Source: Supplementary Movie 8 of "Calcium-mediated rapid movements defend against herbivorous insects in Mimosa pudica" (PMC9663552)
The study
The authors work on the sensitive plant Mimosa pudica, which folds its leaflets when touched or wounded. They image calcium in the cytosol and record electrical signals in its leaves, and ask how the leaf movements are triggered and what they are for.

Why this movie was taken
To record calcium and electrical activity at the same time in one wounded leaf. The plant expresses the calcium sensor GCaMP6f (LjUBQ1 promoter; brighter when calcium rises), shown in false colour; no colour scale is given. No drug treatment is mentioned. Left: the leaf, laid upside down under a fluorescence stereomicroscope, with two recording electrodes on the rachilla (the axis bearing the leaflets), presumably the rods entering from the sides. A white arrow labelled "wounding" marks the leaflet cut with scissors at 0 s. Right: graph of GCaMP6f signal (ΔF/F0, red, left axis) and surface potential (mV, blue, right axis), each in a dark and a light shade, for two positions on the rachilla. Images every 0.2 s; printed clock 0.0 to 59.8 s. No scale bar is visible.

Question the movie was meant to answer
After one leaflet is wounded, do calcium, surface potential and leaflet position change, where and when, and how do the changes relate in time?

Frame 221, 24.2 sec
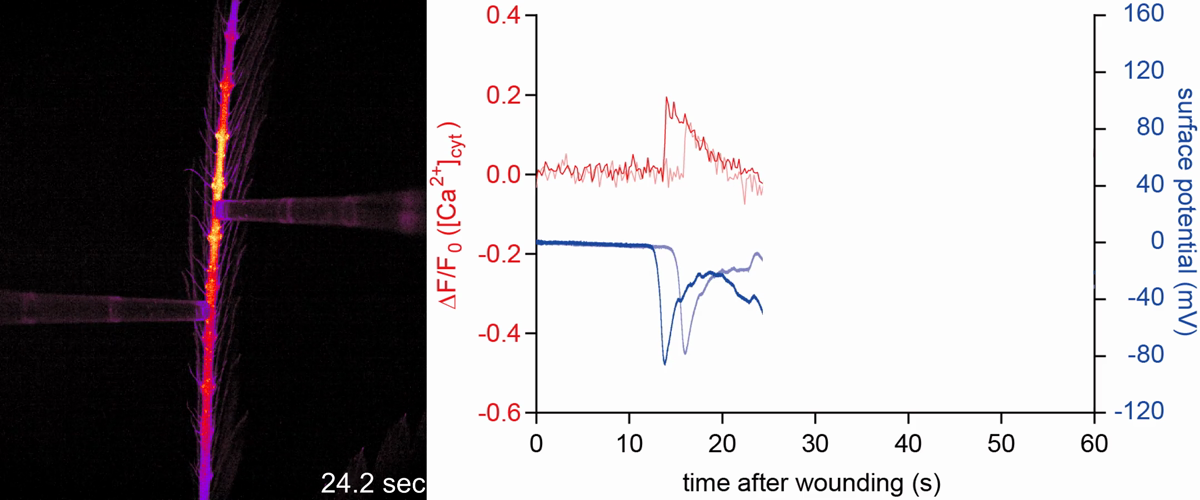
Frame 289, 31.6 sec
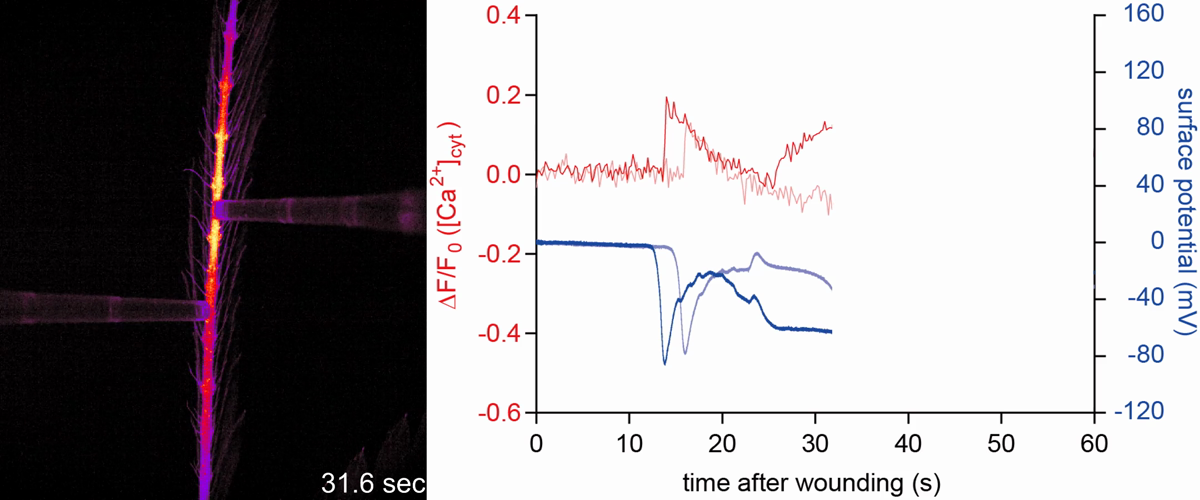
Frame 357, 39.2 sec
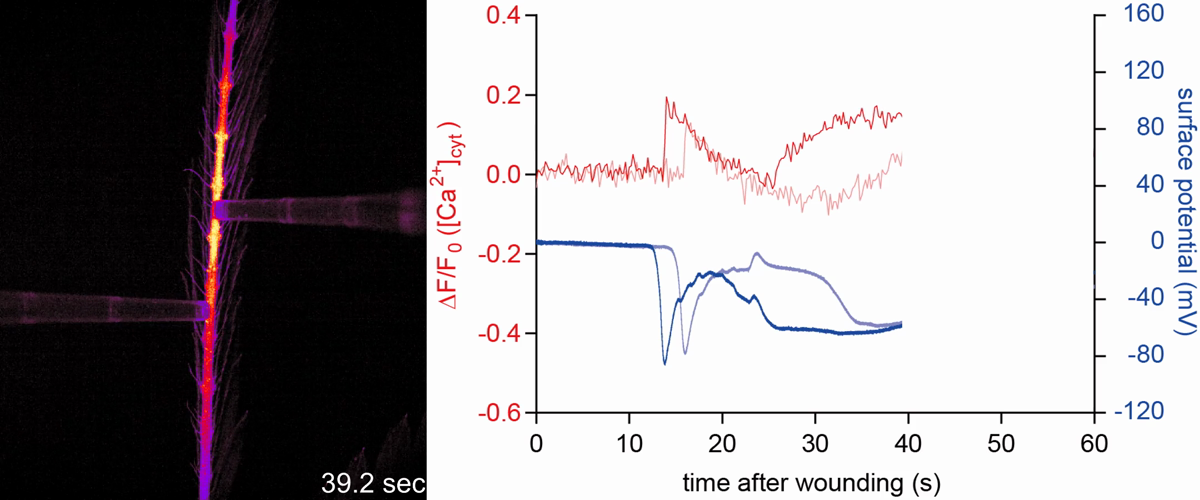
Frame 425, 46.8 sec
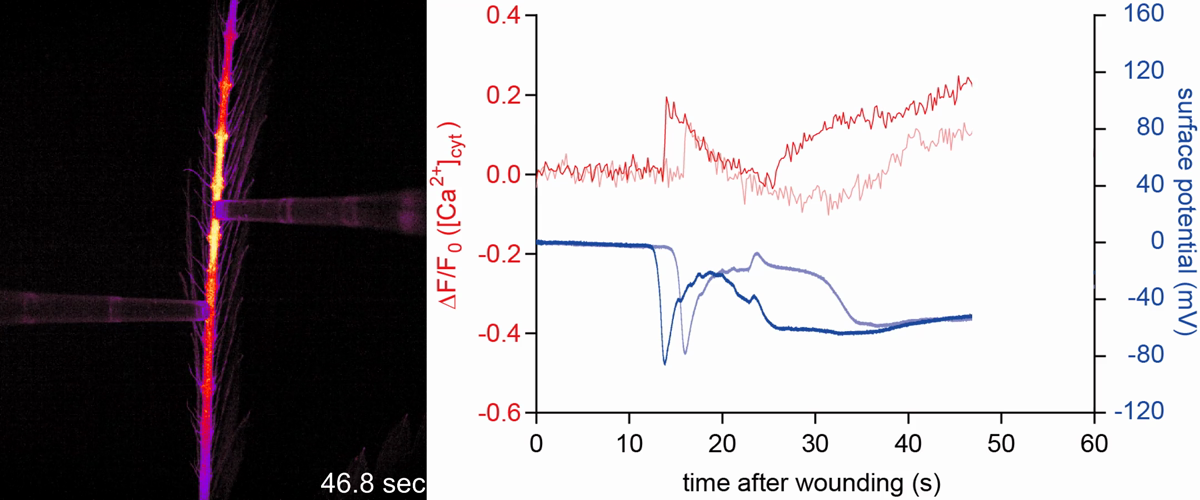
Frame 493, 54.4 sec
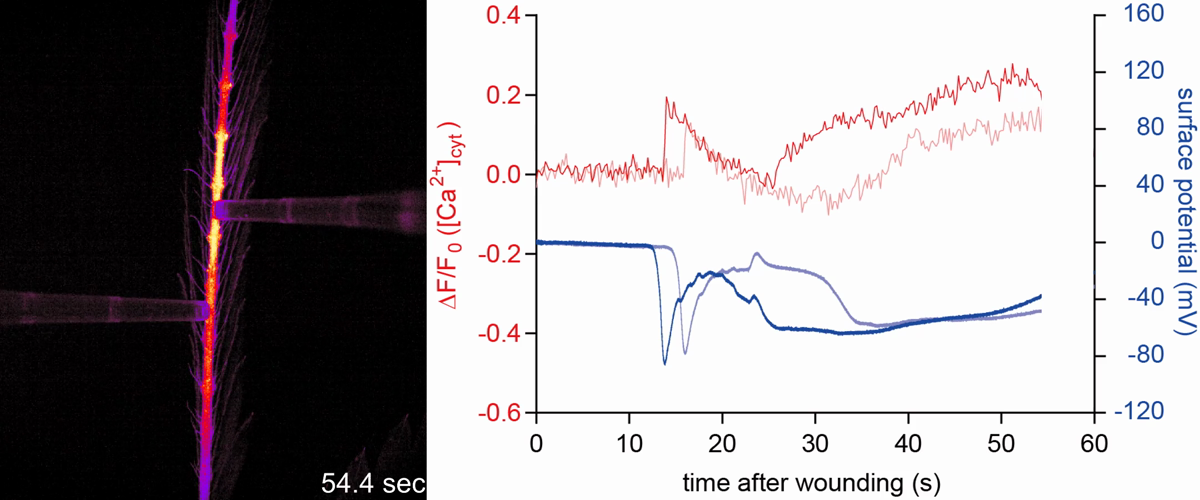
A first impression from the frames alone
A second, slower calcium and voltage response follows the folding wave and moves nothing visible. Frames: after the first calcium rise has cleared (about 22 s), near calcium climbs from about 25.5 s and far calcium from about 32 s. Both potentials sink to about -60 mV and stay low for tens of seconds. Arrival lag between electrodes is about 7-9 s, against 2 s for the first wave, and leaflets stay folded. Established knowledge: Mimosa wounding can evoke an action potential followed by a slower variation potential. Inference: this is a separate signal, perhaps carried by xylem chemistry or pressure and serving something other than movement. The background does not mention two phases, but the authors may well have recognised them.

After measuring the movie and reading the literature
Second slow wound signal follows the leaf-folding wave
After a Mimosa leaflet is cut, a second calcium and voltage wave, roughly three to eleven times slower than the first, follows the leaf-folding wave along the leaf axis; it is real and repeats, but the authors already report it as the known wound-induced variation potential.

Cutting one leaflet of this sensitive plant sends two signals down the leaf axis. The first folds the leaflets. The second, flagged by the first reader, arrives later, moves more slowly and lasts tens of seconds. It is real, repeatable and already reported. Its carrier and purpose cannot be tested with these movies.

The first voltage spike passes the two electrodes 2.15 s apart; the slow fall to about -60 mV passes them 8.5 s apart. Calcium behaves likewise, and the second rise is visible in the leaf image. With the folded leaf as baseline, a front advances between the electrodes at about 0.7 mm/s, against about 3 mm/s for the first (scale). The leaf barely shifts and the electrode's brightness stays flat, so drift or refocusing does not explain it. Two results limit the description: the rise is faint beyond the far electrode, and part of the wound side rises later than rows farther away, so one simple front is not the whole picture.

The second phase appears in 3 of 3 other wounded control leaves opened and in none of the 1 lanthanum-treated leaf, where the first phase is also lost. The paper's plots agree: a second voltage fall in 10 of 10 wounded controls, four of them these same movies, and a clear second calcium rise in 9. The one published touch recording has a single calcium peak. This is the known wound sequence in Mimosa: an action potential, then a variation potential.

The authors say exactly this. They call the signals bimodal, assign the peaks to the action and variation potentials, cite this movie and plot these traces as Fig. 2j. They also raise xylem chemicals and glutamate-receptor-like channels. An independent paper describes the same electrical pair after cutting, 10-25 s apart.

Leaflet movement during the second phase is negligible, but the leaflets were already closed, so this does not show that the signal serves something other than movement. In the one leaf left partly open, slight movement continued as the second wave arrived, probably the tail of folding.

Calcium seems to lag the slow voltage change by 4-5 s. Allowing for calcium regions lying 1 mm beyond the electrodes leaves 0.3-1.8 s at 6 of 6 sites, though one published control shows a longer delay. That delay and the second wave's speed, 0.5-1.0 mm/s in three leaves, are all the paper does not tabulate.

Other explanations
1. Optical artefact of folding, drift or refocus: against, shifts are under 1 px, electrode brightness is flat, a front advances steadily after folding ends, and voltage changes independently. For, in part: the far trace's -0.05 to -0.1 dip may be a folding baseline shift. No calcium-insensitive control exists. Likely 1-2%.
2. A second action potential: against, slower arrival (2.7-11 times), tens of seconds long, different waveform. Likely under 1%.
3. After-phase of the AP: against, a touch AP of larger plotted amplitude has no second calcium rise (Fig. 2i), and the slow phase has its own longer lag. For, in part: the roughly -20 mV offset soon after the AP also follows touch. Likely under 1%.
4. Carrier (within the best explanation): xylem chemical, pressure or relayed calcium. Not separable here; the calcium blockers also remove the AP. The late rise on the wound side means one simple front is not the whole spatial picture.

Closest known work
Nearest: PMC9663552 (opened), the same result from the same recording; nothing is left as new except an untabulated speed. PMC10198565 (opened): cutting Mimosa leaves gives an AP then a VP after 10-25 s (5 experiments); same two phases, on petioles, no calcium imaging. PMC7284940 (opened): review of Houwink's AP and slower wound VP linked to xylem flow in Mimosa; electrical only. PMC5601289 (opened): modelling that favours xylem mass flow of a chemical for VPs; no Mimosa calcium. PMC9586480 (opened): Arabidopsis vascular wound calcium waves at about 0.1-0.5 mm/s explained by bulk flow; near our 0.5-1.0 mm/s, different species, no paired voltage in the passages read. PMC6872641 (not opened, search abstract only): xylem dispersion as a VP mechanism.

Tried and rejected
(a) A real 4-5 s lag of slow calcium behind the onset of the slow voltage fall: largely explained in Movies 8-10 by geometry, since the calcium regions sit 1 mm downstream of the electrodes in both directions (Figs 2h, S4a), costing 1-2 s. Fitted fronts reach the electrode rows at 24.8/33.8, 19.7/31.3 and 18.6/24.2 s against voltage half-times 23.9/32.4, 19.2/29.5 and 17.2/23.9 s. Against this rejection: in S14a near calcium rises about 8 s after the near voltage has fallen (by eye), more than 1 mm would give, so a real delay in some leaves is not excluded.
(b) Pre-stimulus baseline for the image kymograph: folding changes rachilla brightness, so a post-folding baseline was used.
(c) Movement with the second wave in Movie 10, the leaf left partly open: change is 3.1-3.6 units at 16-24 s, while the second wave arrives, against 2.0 for noise, 7.1 just before and 47 for folding; 4.0 at 45-58 s. It looks like the tail of folding plus late drift, but a small contribution of the second wave is not excluded. One leaf, not tracked leaflet by leaflet.
(d) Automatic timing of the light red trace is unreliable where traces overlap.
(e) A blip near 23.5 s on both electrodes at once in the main movie: not a travelling event; not pursued.
(f) Movie 1 as touch control: view unsuitable.

